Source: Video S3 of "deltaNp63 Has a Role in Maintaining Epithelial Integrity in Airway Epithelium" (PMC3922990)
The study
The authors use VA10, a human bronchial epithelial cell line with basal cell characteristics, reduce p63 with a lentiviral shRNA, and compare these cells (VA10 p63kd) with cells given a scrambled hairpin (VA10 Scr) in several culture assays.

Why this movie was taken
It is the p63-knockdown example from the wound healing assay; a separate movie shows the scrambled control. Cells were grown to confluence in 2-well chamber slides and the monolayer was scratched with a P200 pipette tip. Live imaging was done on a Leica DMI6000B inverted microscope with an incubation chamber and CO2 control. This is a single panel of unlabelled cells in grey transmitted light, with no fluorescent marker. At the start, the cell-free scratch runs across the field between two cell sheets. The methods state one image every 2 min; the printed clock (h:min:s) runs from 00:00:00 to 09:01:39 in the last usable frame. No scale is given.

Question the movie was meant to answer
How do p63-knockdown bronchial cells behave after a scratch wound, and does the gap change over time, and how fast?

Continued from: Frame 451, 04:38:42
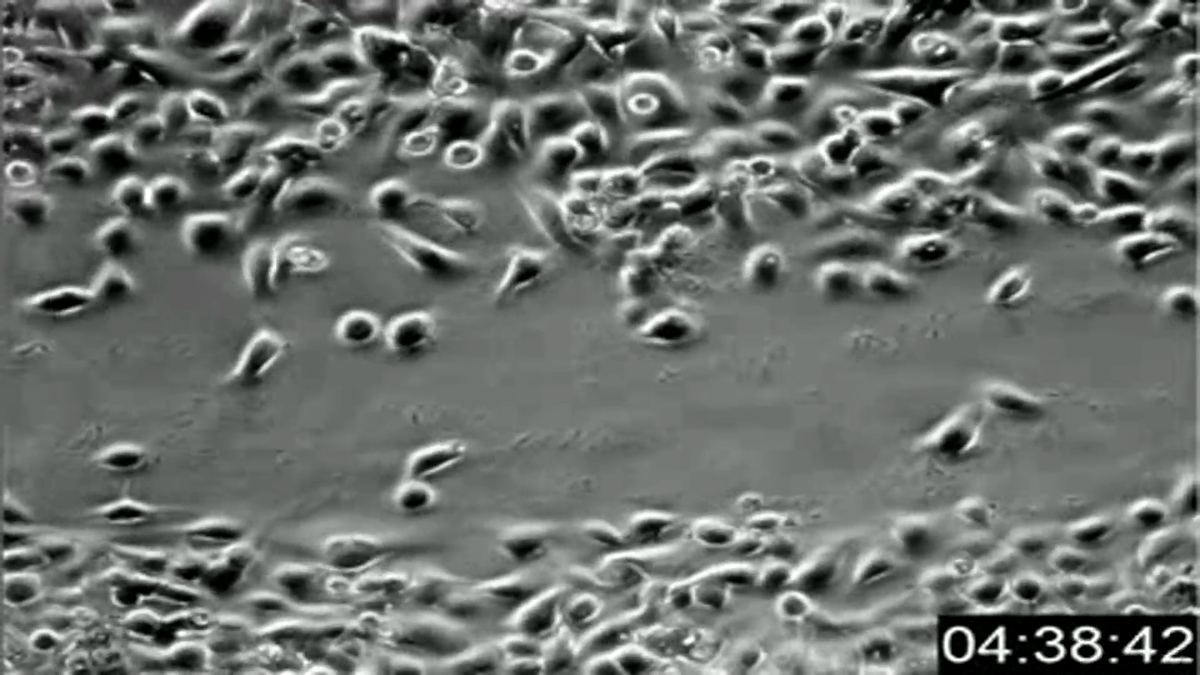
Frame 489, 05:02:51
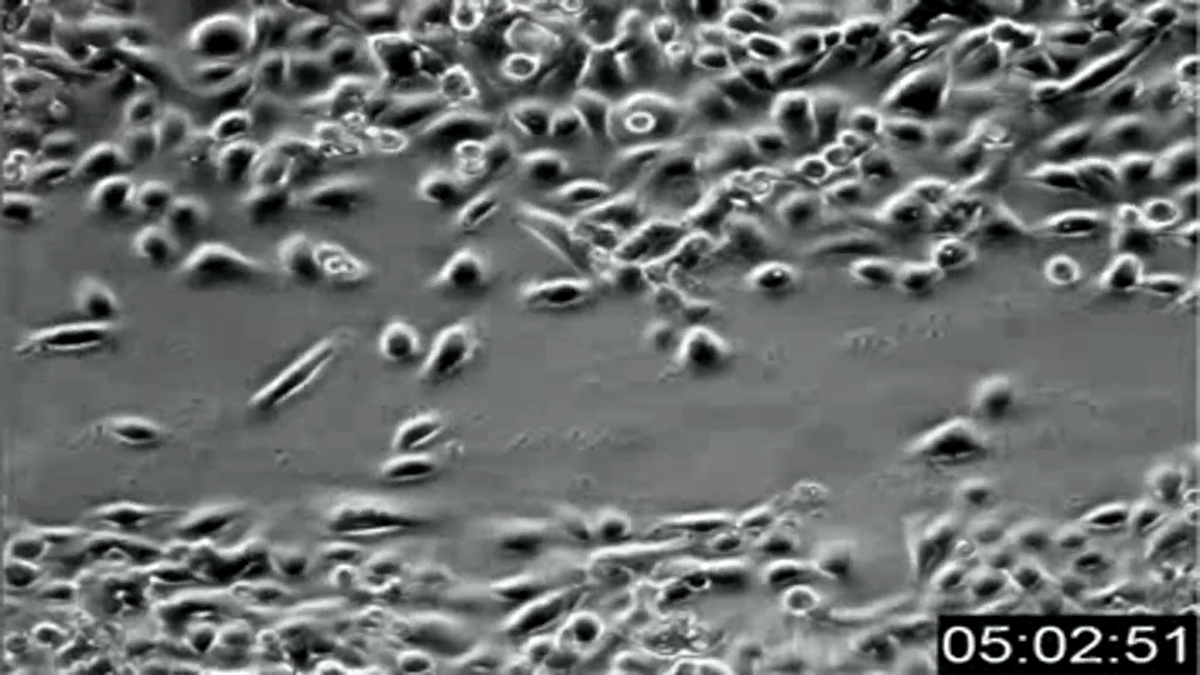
The knockdown cells are still inching inward, and this interval shows that weak cohesion can cost ground as well as slow its gain. Around 4 h 50 min to 4 h 55 min, cells in the smooth margin drew apart near one end, opening a bare notch with a stretched cell along its side. Contraction probably outpulled weak junctions there, though independent crawling could also separate them.

At the ragged margin, the freed leader lengthened into a long, thin rod but moved only modestly, perhaps held by its rear adhesions. The wedge-shaped cell turned parallel to the wound by 4 h 58 min, another lost heading. Nearby, a tailed spindle rounded by about 4 h 50 min. A linked pair at the end of this margin nearest the freed leader moved outward together, as did the touching pair from the smooth margin, so contact and progress can coexist.

Within the sheet, the bright round cell gave way to two small bodies by 5 h 03 min, supporting the suspected mitosis, although fragmentation remains possible.

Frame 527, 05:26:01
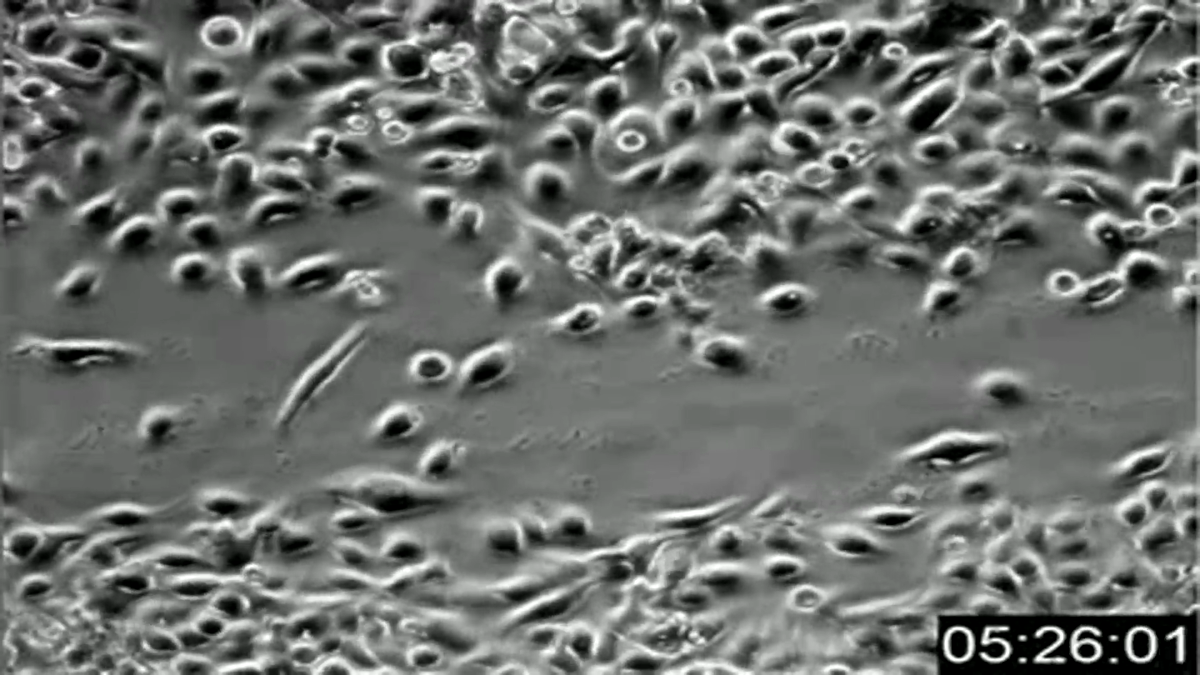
The knockdown cells are losing the few cell–cell contacts they had carried into the wound, so the pairs that suggested contact and progress could coexist now look like temporary partnerships. The pair at the end of the ragged margin nearest the freed leader parted, its front cell lengthening along the wound while the rear one lagged. Two touching pairs ahead of the smooth margin also came apart, one by about 5 h 10 min. Weak junctions probably yielded as each cell followed its own front, though the frames cannot show junctions directly.

The freed leader stayed a long rod and moved mainly sideways, as did the two cells beside it, again with poor heading. The cell that had passed the isolated spindle shortened and rounded well ahead of the rim. The spindle itself has kept its place and shape, and the advancing smooth margin has now reached it. In the ragged margin, a crowded cluster drew into rounded bodies, perhaps from contraction or lost grip.

The notch in the smooth margin partly refilled as separate cells spread across its mouth, so that loss was reversible. Other edge cells also crept outward, and about three-fifths of the original bare area is now covered.

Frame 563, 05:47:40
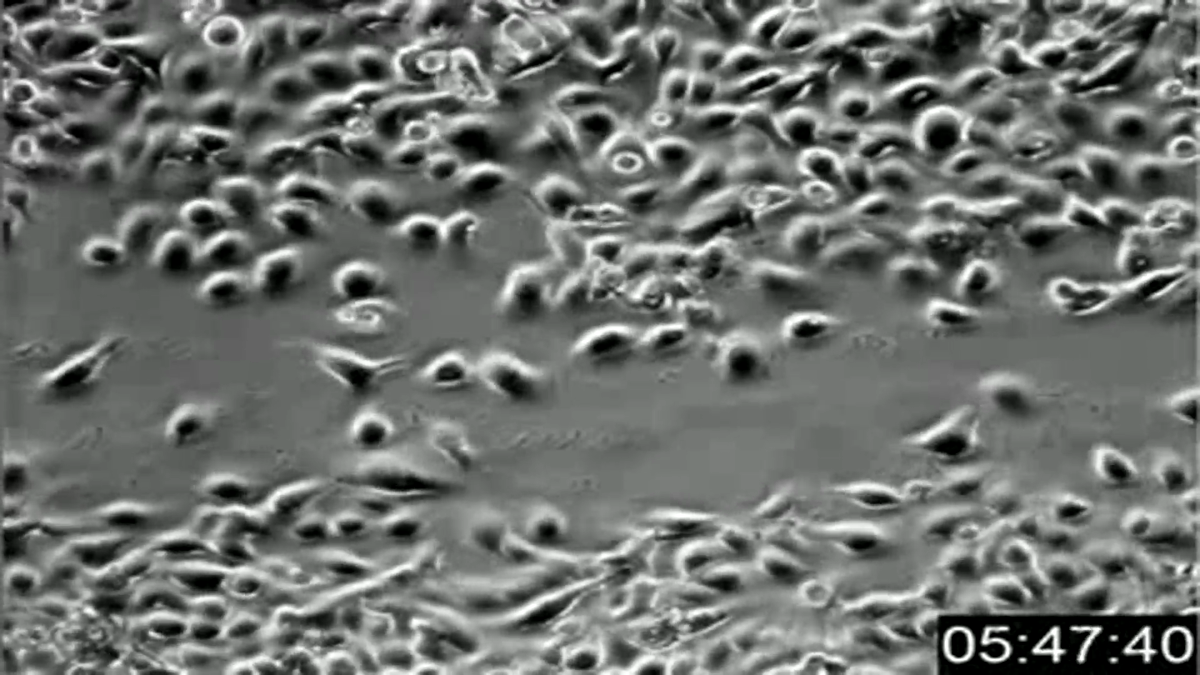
The knockdown cells are still spending much of their motility on reshaping and sideways travel. The freed leader shows this most clearly: its long rod shortened from about 5 h 33 min and became branched by 5 h 41 min, with arms pointing in different directions and its body moving little. Several protrusions probably compete without one becoming a lasting front, which supports unstable polarity over the lost tether as its main limit.

In front of the crowded cluster, two neighbouring edge cells elongated and stepped outward side by side, so parallel movement remains possible. Farther along the ragged margin, however, others slid along the wound and one separated cell drifted back toward the sheet. The cluster has partly loosened, and two similar bodies lay together at its inner side by 5 h 41 min; they could be daughters or cells newly uncovered.

Near the smooth margin, one spindle broadened into a triangle with only a small advance. The gap is slightly narrower but still open.

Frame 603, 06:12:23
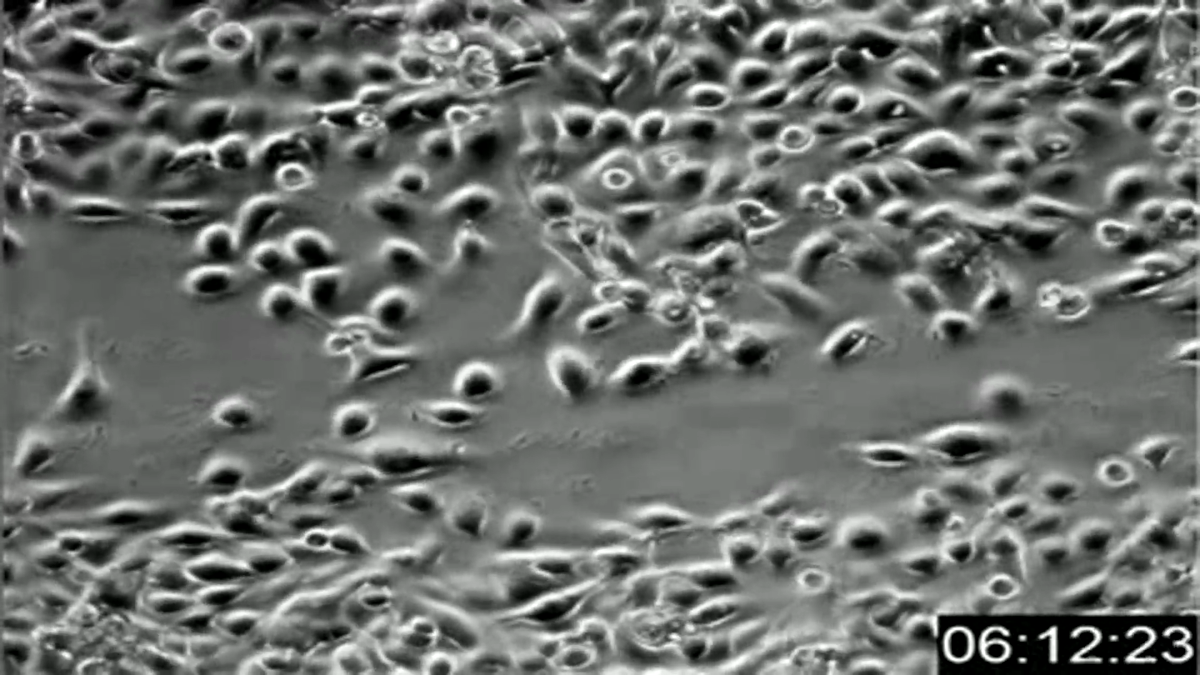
The knockdown cells briefly reached across the wound, but the contact did not hold. The branched leader resolved its competing arms into one axis by 5 h 57 min, so it can settle on a direction for a while. By 6 h 00 min it had sent a thin process to a cell lying ahead of the smooth margin. The process thinned and was gone by 6 h 12 min, leaving a wedge turned along the wound. The contacted cell rounded out into a compact spindle. Weak junctions or contact-triggered retraction could each explain this, and overlap without adhesion is possible.

At the ragged margin, a loose group slid along the wound and slightly outward, while one neighbour moved back to the sheet by about 6 h 00 min and flattened along its edge. Ahead of the smooth margin, the triangular cell stretched parallel to the wound as a rim spindle moved out beside it. Scattered cells now nearly span part of the gap; elsewhere it remains open.

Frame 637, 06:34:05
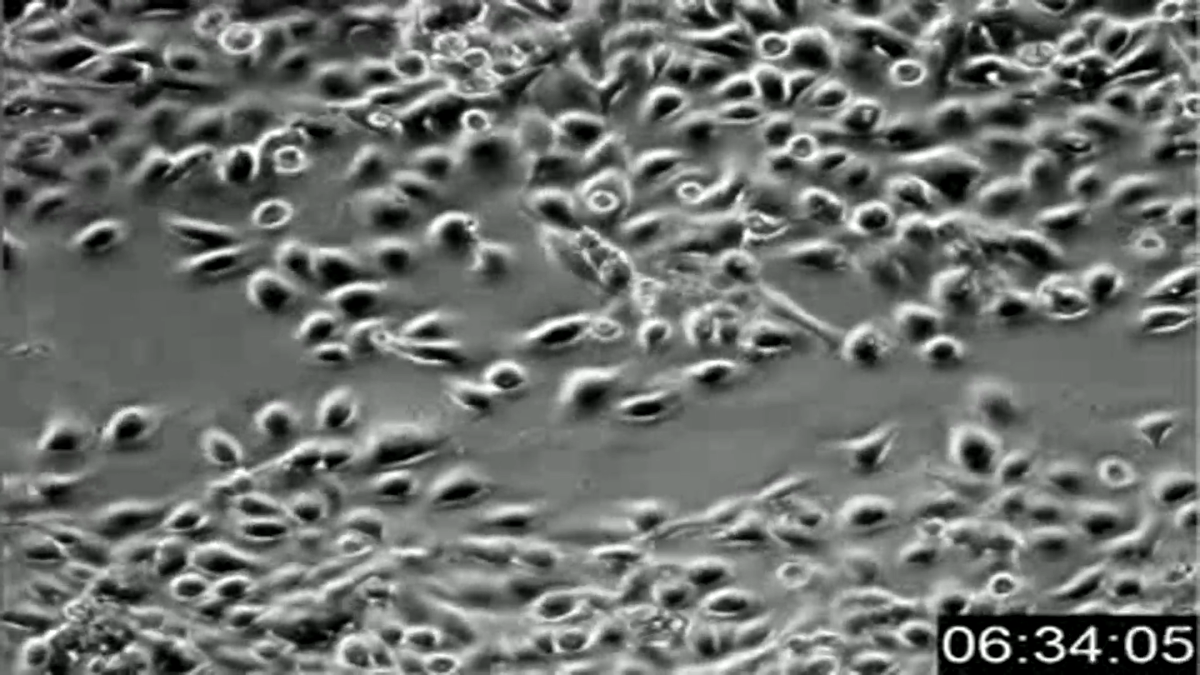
The knockdown cells are gaining ground on both sides, and some contacts now last long enough for cells to travel together, though polarity remains unstable. In the narrowest part of the gap, a round cell and a compact spindle came together by about 6 h 24 min and stayed side by side as they shifted along the wound. Brief touching therefore need not end in retraction, although adhesion itself cannot be seen. Just behind them, the wedge-shaped front cell thinned along the wound as a follower drew up beside it, so its outward heading was lost again.

At the wound's open end, a triangular cell whose long tail pointed toward the ragged margin withdrew it by about 6 h 30 min, rounded and moved along the wound and back toward the smooth side. Of two spindles ahead of that rim, one rounded while the other turned into a wedge. Elsewhere at the ragged margin, several cells stepped outward, one trailed by a long, thin cell. The gap is slightly narrower but unbridged.

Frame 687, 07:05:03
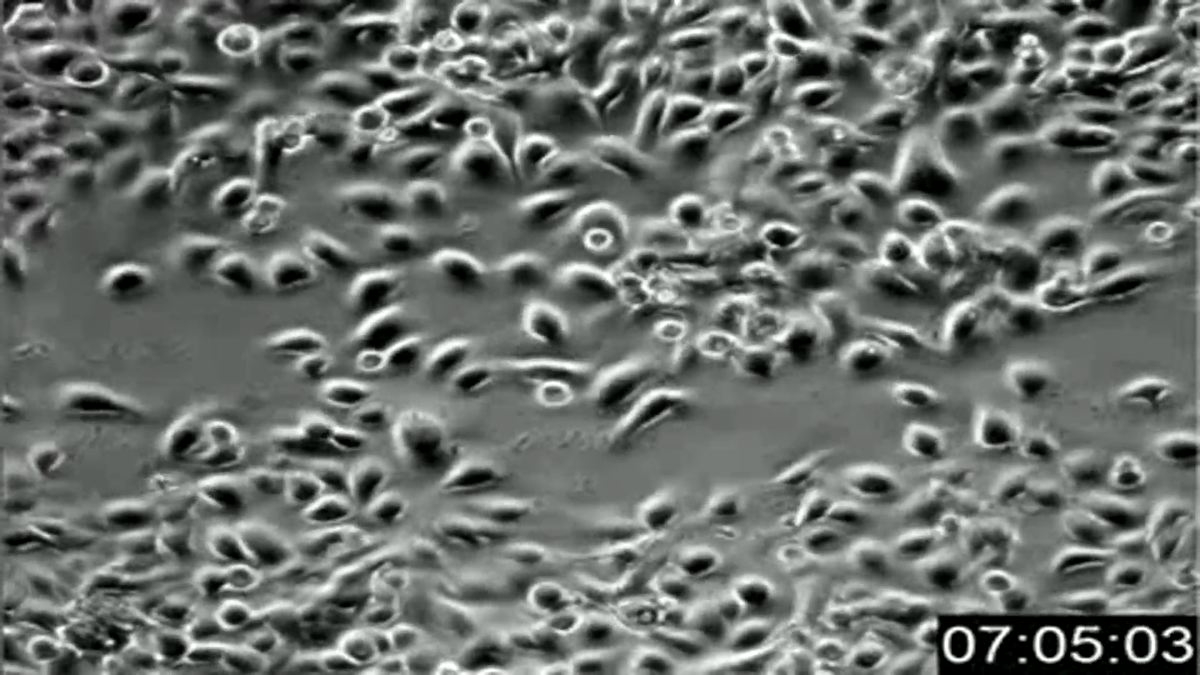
The knockdown cells have nearly spanned the narrowest part of the gap, but as scattered individuals with no continuous sheet behind them. There, the round cell and compact spindle that had travelled together came apart by about 6 h 53 min, so their contact lasted longer than most but was still temporary. The round partner then stayed bright and rounded; mitosis or lost grip are both possible, and it has not divided. A branched cluster beside them separated by about 6 h 43 min. One of its cells then crept back into the bare space behind the front, while a neighbour stretched thin along the wound, so free surface in any direction seems able to draw these cells.

Among the loose cells farther back, one that had been round since at least 6 h 34 min pinched into two equal bodies by about 6 h 57 min, the form expected of cytokinesis. Elsewhere at the front, two cells turned obliquely into the gap side by side, making a modest advance. On the smooth margin, a flat spindle shortened and thickened by about 7 h, with a ruffled edge facing the ragged side, and another stretched out toward the open end. Elsewhere the gap remains clearly open.

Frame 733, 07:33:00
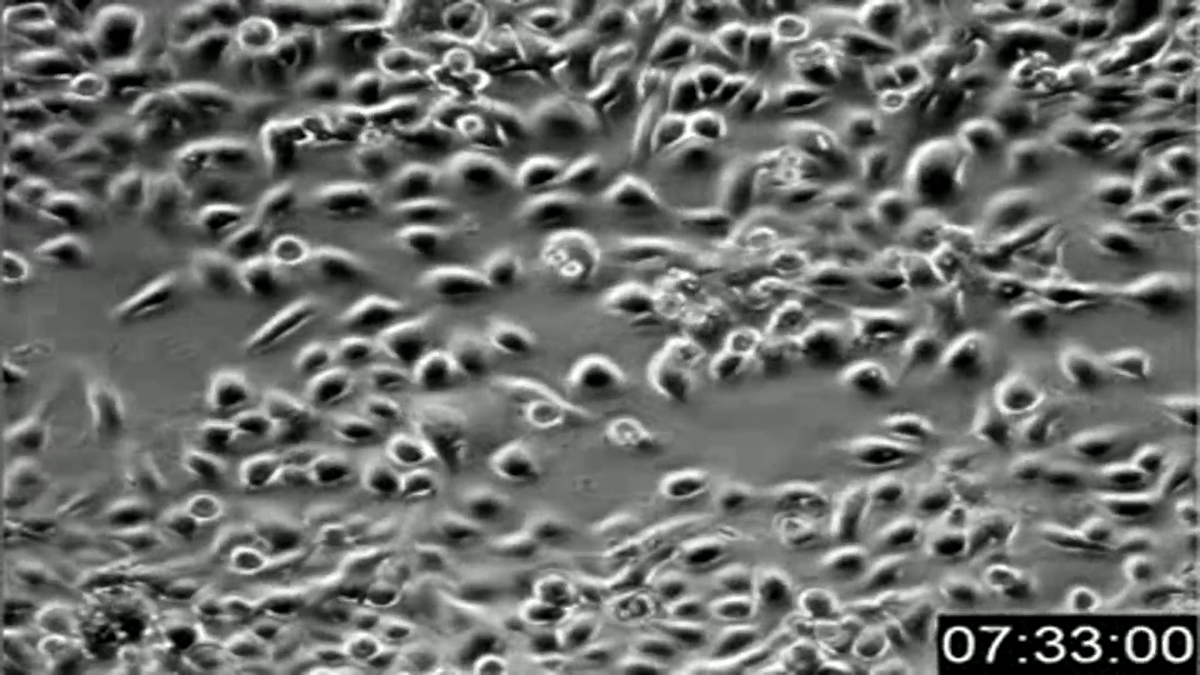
The knockdown cells now bridge the narrowest part of the gap with a loose scatter of bodies from both margins, still separated by bare substrate, so this is contact without a sealed sheet. The long-rounded cell there has not divided; it became oval while its thin neighbour swung obliquely into the gap, leaving lost grip or delayed mitosis possible.

Farther along, the two oblique front cells did not keep their parallel heading. The leading one shortened by about 7 h 18 min and was bright and rounded by 7 h 23 min, either losing grip or entering mitosis, while its partner slid along the wound and curled up beside the sheet, another stalled advance. Behind the front, the two bodies from the pinched cell had flattened into separate spread cells by about 7 h 13 min, as daughters do, so that division is well supported. Nearby, a bright round body enclosed within the outline of a large flat cell became two small bodies by about 7 h 30 min. It had been there, unchanged, since at least 3 h 36 min, so an engulfed or adherent cell breaking up is likelier than mitosis.

At the open end, a smooth-side cell turned across the wound. Opposite, several rim cells crept outward, leaving open pockets between spanned stretches.

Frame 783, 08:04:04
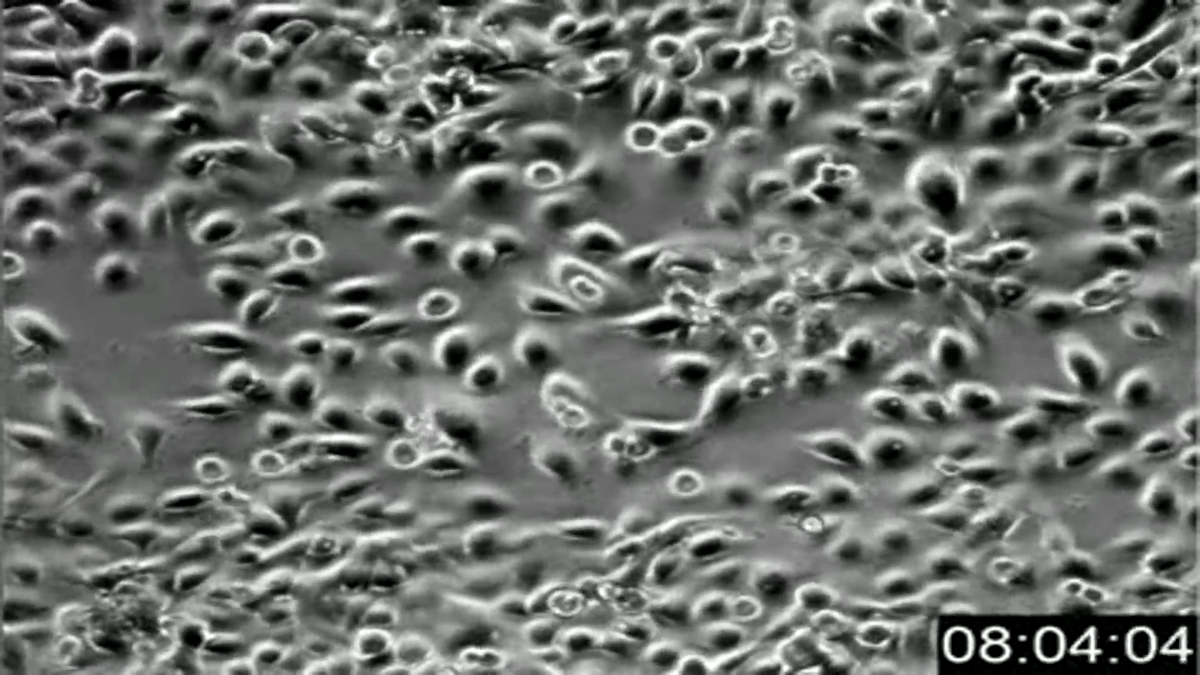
The knockdown cells at the front keep rearranging around bare substrate without filling it, so the narrowest region remains a loose bridge around an open pocket. Beside that pocket, a compact cell stretched along its inner rim by about 7 h 48 min, near a round cell, then formed a curved strand with a neighbour by 8 h 04 min. Probably its adhesions held at both ends while it thinned, so it lined the pocket but hardly covered it.

That round cell is the front cell that rounded at about 7 h 23 min; by 7 h 57 min it had become two touching bodies, so its rounding was probably mitosis rather than a lost grip. The long-rounded cell beside it gained two lobes by about 7 h 48 min, and two bodies now sit within the outline of a spread cell. Late division, overlap with its thin neighbour, or engulfment would look alike. Farther back, the two small bodies within the flat cell were one oval again by about 7 h 43 min, which daughters would not be expected to do.

Cells from the smooth margin crept along the remaining open pocket and shortened it. At the open end, several cells lie parallel to the wound, leaving substrate uncovered.

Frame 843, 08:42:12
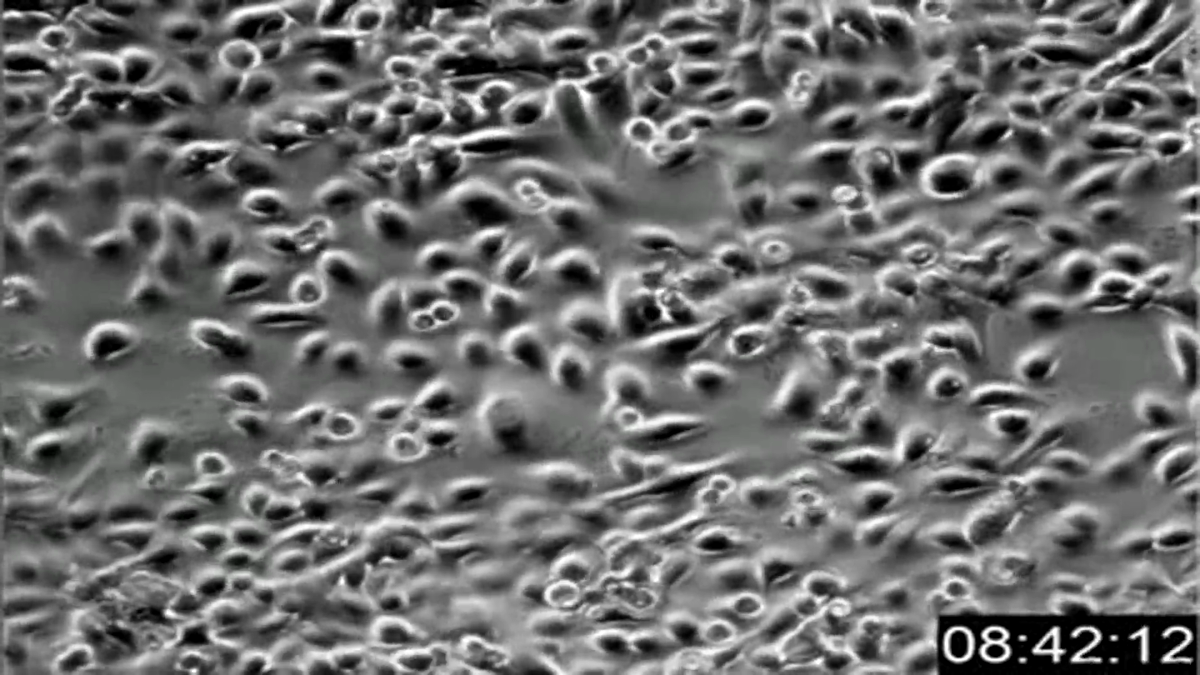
The knockdown cells are still reshuffling around bare substrate, and division continues alongside their crawling. Beside the narrow pocket, the curved strand parted by about 8 h 10 min. One half drew away gradually and rounded up, while the other stayed stretched along the rim. With no sudden recoil, release of adhesion and independent crawling explain the break as well as tension does; either way the contact did not hold. Between about 8 h 22 min and 8 h 42 min, several bright round cells, one on each side of the pocket and others in the ragged side's loose cells, each gave way to two similar touching bodies. Repeated rounding then pairing makes mitosis likelier than fragmentation, so reduced p63 has not stopped the cycle, though these few daughters cover little area.

The two bodies within the spread cell partly separated by 8 h 35 min, one now outside it, which weakens engulfment and leaves late division or overlap.

Smooth-side spindles shortened the pocket, and a cell at the open end crawled along the wound and rounded. At the opposite end, cells drew apart and widened a bare patch. The gap is crossed but not sealed.

